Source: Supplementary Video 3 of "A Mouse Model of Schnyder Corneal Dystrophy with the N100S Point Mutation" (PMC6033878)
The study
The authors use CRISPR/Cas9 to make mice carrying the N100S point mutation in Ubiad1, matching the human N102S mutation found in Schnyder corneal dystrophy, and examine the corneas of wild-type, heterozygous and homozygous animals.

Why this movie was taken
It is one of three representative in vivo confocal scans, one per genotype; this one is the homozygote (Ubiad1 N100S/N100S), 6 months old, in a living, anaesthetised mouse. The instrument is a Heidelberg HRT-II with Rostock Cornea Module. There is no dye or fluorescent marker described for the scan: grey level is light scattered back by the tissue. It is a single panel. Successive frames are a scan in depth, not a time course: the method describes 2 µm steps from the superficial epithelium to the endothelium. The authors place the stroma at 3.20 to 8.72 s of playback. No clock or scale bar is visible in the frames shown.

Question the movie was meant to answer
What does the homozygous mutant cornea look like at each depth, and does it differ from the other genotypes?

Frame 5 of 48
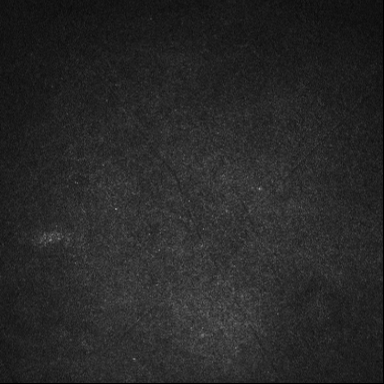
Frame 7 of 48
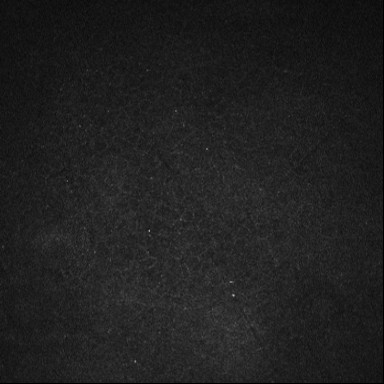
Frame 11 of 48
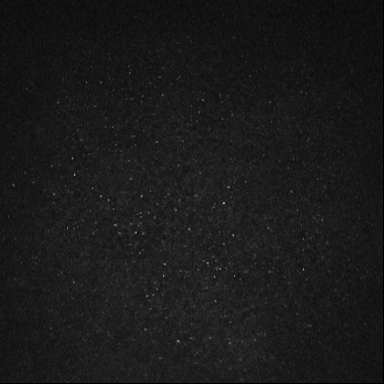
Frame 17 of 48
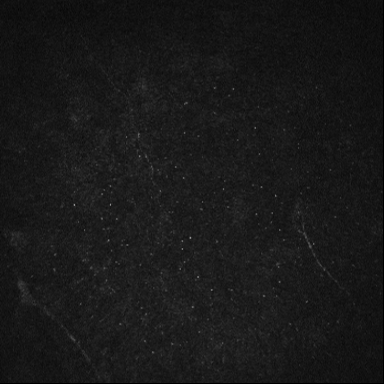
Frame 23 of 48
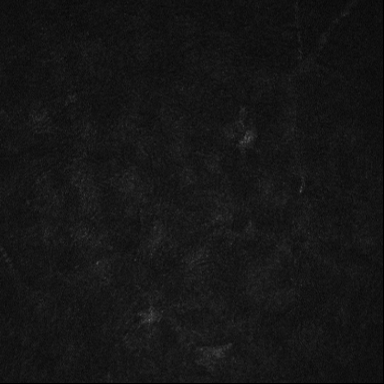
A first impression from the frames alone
Numerous sharp point scatterers in the homozygote's deep epithelium stop at the basal lamina. Seen: dots multiply after the cell-outline net fades, peak near frame 13, remain among the first nerves at frames 17-18 and are almost gone at frame 19, when mottled stromal bodies dominate. Most last one or two depth steps, so each is small and many levels are occupied. From the notes: the companion wild-type scan shows only a handful at this level. Known: small round epithelial deposits occur in human Schnyder eyes, and altered mitochondria are reported in an N100S line. Inference: an epithelial cell-borne inclusion (lipid, altered mitochondria or granules) could precede visible stromal change. One eye per genotype, and backscatter does not identify content.

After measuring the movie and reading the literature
Bright dots in mutant mouse corneal epithelium, already published
The deep surface layer of the cornea in this mutant mouse is full of tiny bright specks that are nearly absent from the normal mouse's scan, but the authors already reported and counted these specks and do not know what they are made of.

The dots are real, and the source paper already reports them. What they contain, whether they lie inside cells, and whether genotype causes them were not tested here; the movies give one eye per genotype.

In the one homozygote scan, sharp bright points appear as the epithelial outlines fade, reach 102-119 per frame at frames 11-13, dip to 48 at frame 15, return to 87-95 among the first nerves at frames 16-17, and drop to 7 at frame 19. Neither comparison scan has this population: the wild type holds 0-4 per frame in frames 10-16 and the heterozygote 7-21 in frames 9-13. Of 796 sightings, 49.9% recur one step deeper against 4.5% by chance, and 243 of 301 dots last no more than two frames. They are compact objects, not noise or vertical fibres.

Three measurements cut the other way. First, the strict detector would miss such dots in the wild type if it were blurred by as little as 0.7 pixel. A lower threshold tolerates that blur and still gives 1-37 in wild type against 179-327 in the homozygote, but blur of a full pixel is not excluded. Second, at that lower threshold the heterozygote has 92-151 points, only two to three times fewer, on a brighter background. Third, fixed-threshold counts rise to 23-44 in the homozygote's deep stroma, above wild type; the excess disappears when noise is normalised. The clean end at the epithelial base therefore holds for frames 19-35.

The paper states the finding in its abstract and Results: dot-like deposits in the intermediate and basal epithelium of homozygotes from 6 weeks, sporadic in heterozygotes, undetectable in wild type. Figure 2C shows them and plots about 115 particles per frame against near zero, in a study of five mice per genotype. It is that cohort, not these movies, that ties the dots to genotype.

The authors found no filipin or cholesterol difference, no birefringence and no lipid deposits by electron microscopy, and call the identity undetermined. Abnormal mitochondria occur also in heterozygotes, keratocytes and endothelium, so they do not alone explain dots dense in homozygous epithelium (inference). Human Schnyder eyes show small round epithelial deposits by the same method.

Beyond print there remains only the depth-persistence measurement, and a weak hint that this single 6-month eye lacks sharp anterior stromal dots although stromal deposits are said to grow with age. Observation confirmed; explanation of content untested; finding already published.

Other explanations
1) Focus, gain or noise difference: noise rejected by persistence; gain against WT unlikely, means match; WT blur of 1 px or more not excluded, but cannot explain the authors' cohort. About 7% as main cause of the movie contrast. 2) Vertical nerve endings seen end-on: should persist as columns; only 6 of 301 dots last five or more frames and recurrence reaches chance by three to four steps, and WT nerves are visible without dense dots. About 2%; oblique endings not excluded. 3) Small immune cells: about 2 px size, no processes seen; about 1%. Composition within the best explanation is open: cholesterol is disfavoured by the authors' filipin, polarisation, lipidomics and EM, largely at 4 months rather than 6; altered mitochondria possible, but they also occur in het cells, keratocytes and endothelium; raised glycerophosphoglycerols in homozygous whole corneas (4 species) are not localised to dots.

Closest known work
Nearest: PMC6033878 (source; opened): same line, dots, layer and instrument, counted at 6 weeks; movie is 6 months. Left as new: only the depth-step persistence measured here, a detail. PMC7125492 (opened, passages): human Schnyder eyes, small round hyper-reflective epithelial deposits in five of seven patients; differs in species, age and heavy stromal deposits. PMC6402834 (opened, passages): independent N100S knock-in, sterol accumulation and age-dependent opacity; no confocal dots in the passages returned. PMC6668851 (opened, passages): G184R heterozygotes, opacity and free cholesterol in old mice, barely detected at 3 months; different allele.

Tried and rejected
Camera noise: rejected by persistence. Vertical columns: not found. Regular one-per-cell arrangement: no evidence. Curvature signature at frames 17-18: not shown, dots spread over all annuli. Homozygote deep-stroma dot excess: present at fixed threshold, not at 6 sigma. Two searches for a wild-type mouse confocal baseline with dots found none. Playback rate was not read from the file, so the authors' stroma time window is not mapped to frames with certainty. Corrected from the first version: WT 6-sigma range is 1-12, not 1-15, and the wording 'no stromal excess' is narrowed.

